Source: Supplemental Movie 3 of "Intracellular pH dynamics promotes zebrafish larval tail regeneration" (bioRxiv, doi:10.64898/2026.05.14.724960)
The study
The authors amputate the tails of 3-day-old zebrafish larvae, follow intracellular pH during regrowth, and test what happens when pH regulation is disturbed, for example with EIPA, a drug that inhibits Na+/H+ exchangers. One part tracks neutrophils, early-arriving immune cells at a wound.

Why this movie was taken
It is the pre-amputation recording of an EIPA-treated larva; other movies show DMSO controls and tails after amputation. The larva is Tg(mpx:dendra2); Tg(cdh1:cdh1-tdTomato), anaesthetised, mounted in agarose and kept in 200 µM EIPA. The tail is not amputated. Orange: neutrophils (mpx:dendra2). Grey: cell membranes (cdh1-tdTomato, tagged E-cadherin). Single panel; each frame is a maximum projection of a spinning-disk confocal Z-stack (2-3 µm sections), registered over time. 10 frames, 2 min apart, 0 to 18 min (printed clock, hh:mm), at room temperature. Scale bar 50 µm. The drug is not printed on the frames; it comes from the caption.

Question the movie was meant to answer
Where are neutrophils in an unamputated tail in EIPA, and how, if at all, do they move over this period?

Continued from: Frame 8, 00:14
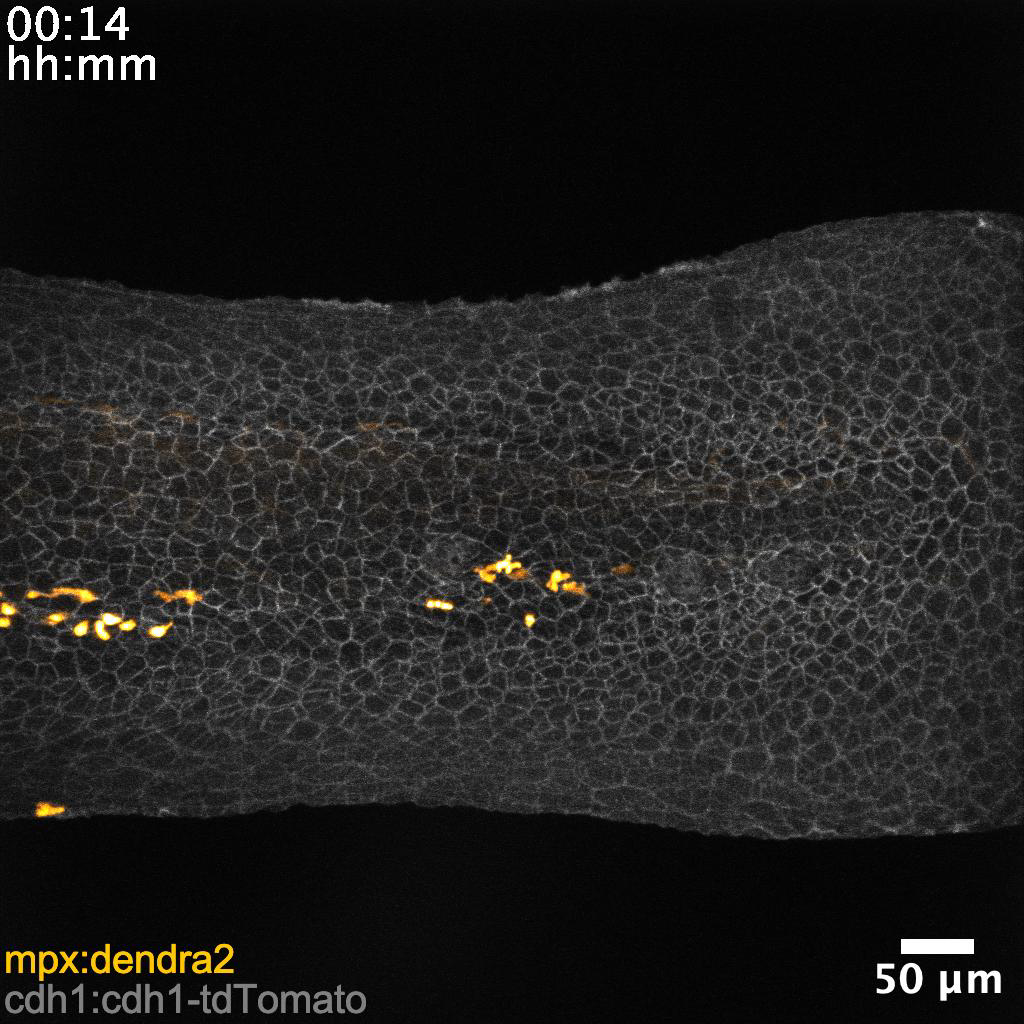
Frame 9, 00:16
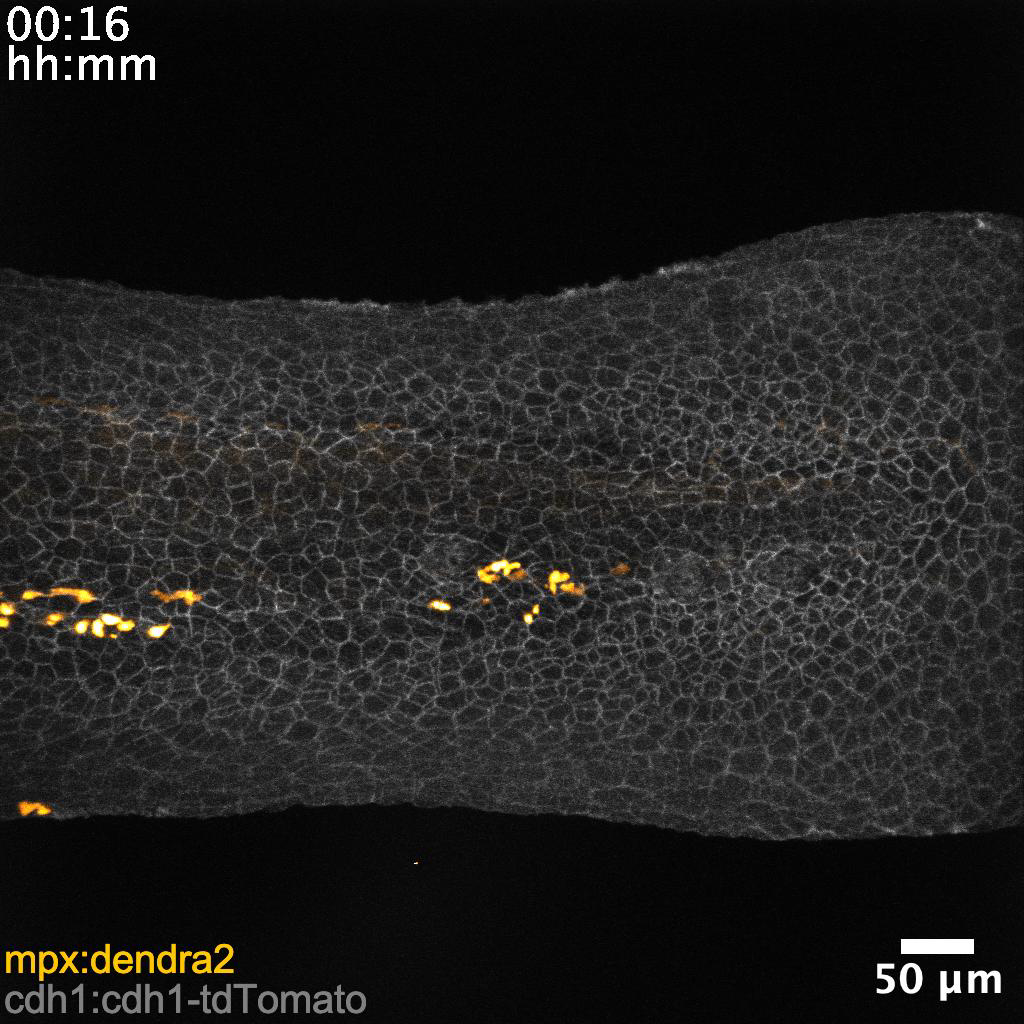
The fin-margin neutrophil has picked up speed again, so the slow phase was a pause for repolarisation rather than a decline under EIPA. After allowing for tissue drift it covers about 9 µm trunkward, or 4-5 µm/min. Front and rear advance by nearly the same distance, so protrusion and rear contraction are back in step after taking turns over the last two intervals. Its heading along the margin is unchanged.

The three-lobed body beside the tailward group draws in mainly its trunkward end, shortening from about 19 to 15 µm as its lobes merge. This favours one cell that extended and then retracted over the overlapping cells considered earlier. Nearby, a rounded neutrophil in the tailward group sends a short lobe dorsally while its body stays put, and the branched cells above it become more compact. In the trunkward cluster, the bulb beside the long neutrophil enlarges and moves about 3 µm farther trunkward on a thinning bridge, while the long cell's own body stays fixed. That fits a second neutrophil pulling away better than a process of the long cell. The epidermis remains closed, with no tailward recruitment.

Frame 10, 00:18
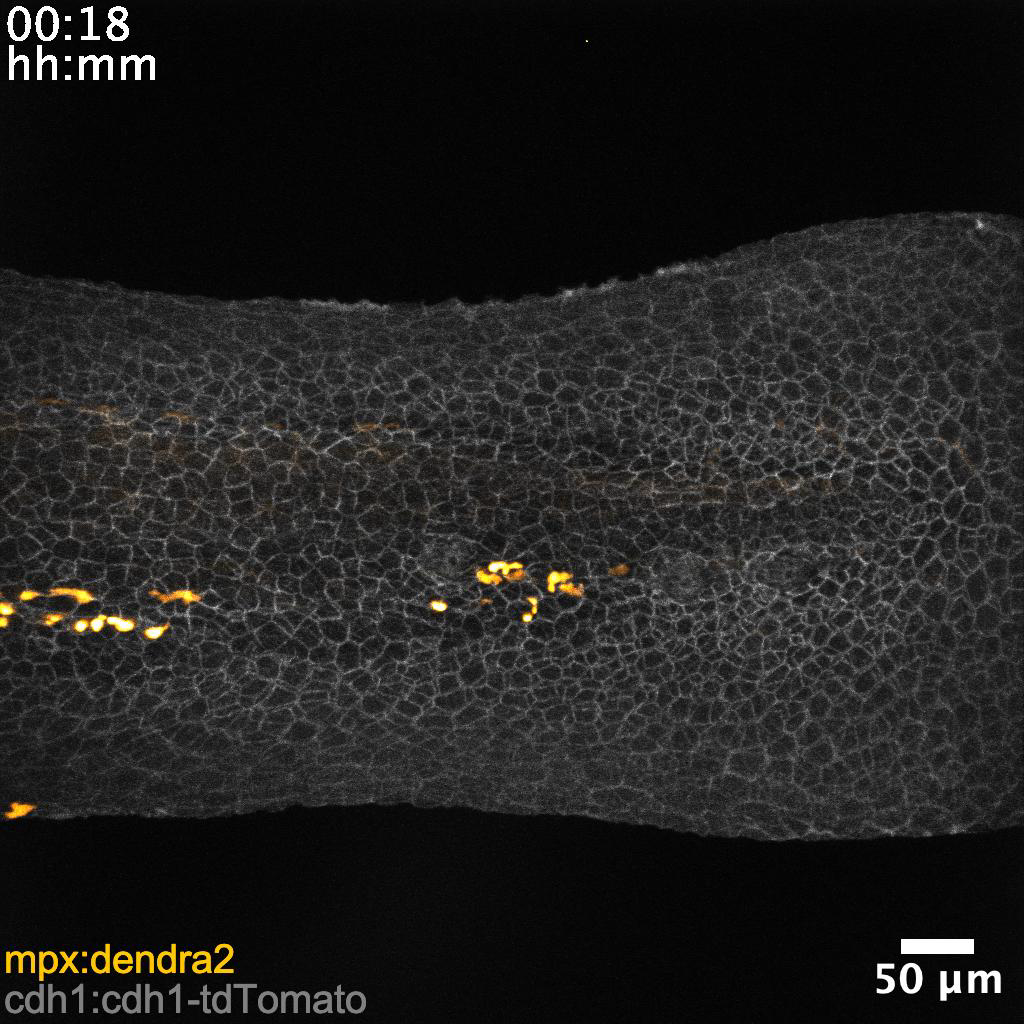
The fin-margin neutrophil keeps crawling trunkward, covering about 9 µm beyond tissue drift (4-5 µm/min). Front and rear again advance together while its outline changes from lobed to a wedge tapering trunkward, so protrusion and rear contraction remain coupled in EIPA.

The formerly three-lobed body rounds up further, from about 15 to 12 µm, completing an extension and retraction that gained little ground. Nearby, the neutrophil that sent out a dorsal lobe lengthens it by roughly 4 µm into a hook, with its body nearly still. In the trunkward cluster, two adjoining cells now form one elongated shape, probably by sliding together or overlapping. The bulb has detached from the long neutrophil, leaving two cells much as at the start. It is probably the compact cell, back within about 5 µm of its original place after a short excursion along its neighbour.

Over 18 min, most neutrophils stay in the ventral band, changing shape or making short local moves, while a few crawl farther. The skin remains closed and no neutrophils gather tailward. Whether EIPA alters speed or numbers needs the DMSO control.

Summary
In this unamputated tail, neutrophils form a largely resident population beneath a closed epidermis, with a few crawling members. E-cadherin outlines remain continuous from 00:00 to 00:18. Most mpx:dendra2 cells stay in a ventral band, probably in or near the caudal haematopoietic niche, in a trunkward cluster and a smaller tailward group. They change shape and make short local moves but rarely leave. A body beside the tailward group stretches from 00:08 to 00:12, then shortens and rounds up by 00:18; the brightest mass in that group shifts about 9 µm dorsally from 00:10 to 00:14; and a compact cell in the trunkward cluster probably slides along its long neighbour at 00:10 and returns by 00:18.

An elongated midline neutrophil moves trunkward and leaves view around 00:04. The fin-margin neutrophil travels trunkward throughout, about 80 µm beyond tissue drift, averaging 4-5 µm/min. It speeds up by 00:06, forks at 00:08, slows to about 3 µm/min from 00:10 to 00:14 while extending its front (00:12) and then drawing in its rear (00:14), and resumes. Such cycles fit amoeboid crawling, in which actin-driven protrusion is coupled to rear contraction, although neither was labelled. Crawling therefore persists in EIPA. In human neutrophils, blocking NHE1 prevents the swelling that boosts chemoattractant-driven migration but spares the volume oscillations of the motility cycle (PMC11219036), so slower crawling rather than arrest is plausible.

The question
Neutrophils lie mainly in the ventral band, with one at the ventral fin margin and, at first, one near the midline. Most keep their positions relative to the drifting tissue while changing shape; comparing 00:00, 00:10 and 00:18 shows this. The margin cell crawls persistently trunkward in every interval, and none visibly accumulates in the tailward tissue. The movie answers clearly where this larva's neutrophils are, and partly how they move: two-minute sampling, projected depth and overlapping cells blur identities, and only one crawler is followed throughout. In the companion DMSO movie, neutrophils are strung more evenly along the tail and shift more: after drift correction, the area they cover overlaps by about 47% between successive frames, against about 68% here, and 27-30% of the starting area is still occupied at 18 min, against 51-54%. That agrees in direction with the lower mean neutrophil speed the authors report in EIPA, but with one larva each, and neutrophils differently placed from the start, it cannot by itself assign the difference to the drug.

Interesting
First, the margin neutrophil keeps one heading without a visible wound. The fin edge may guide it physically, or a local cue may attract it. The persistence is certain in this cell; the cause is unknown. Tracking many margin cells in DMSO and EIPA, with collagen labelled, would test edge guidance.

Second, the ventral neutrophils stir without leaving, suggesting active retention rather than immobility. I am fairly confident of the shape changes, less so of retention; CXCR4-CXCL12 signalling retains neutrophils in this tissue in other work (PMC6684839). In the post-amputation EIPA movie, which by its matching cells and streaks looks like the same larva, the tailward group has scattered toward the wound by about half an hour, while many trunkward cells remain. Blocking CXCR4 while imaging vessels and neutrophil actin would test whether these cells are tethered, confined or inside vessels.

Third, rounded patches of finely packed, E-cadherin-outlined cells flank the tailward neutrophil group. They are probably lateral-line neuromasts, though no marker identifies them, and their closeness may be coincidence. Hair-cell dye could confirm identity; neutrophil distances across larvae, with and without neuromast ablation, would test for an association.

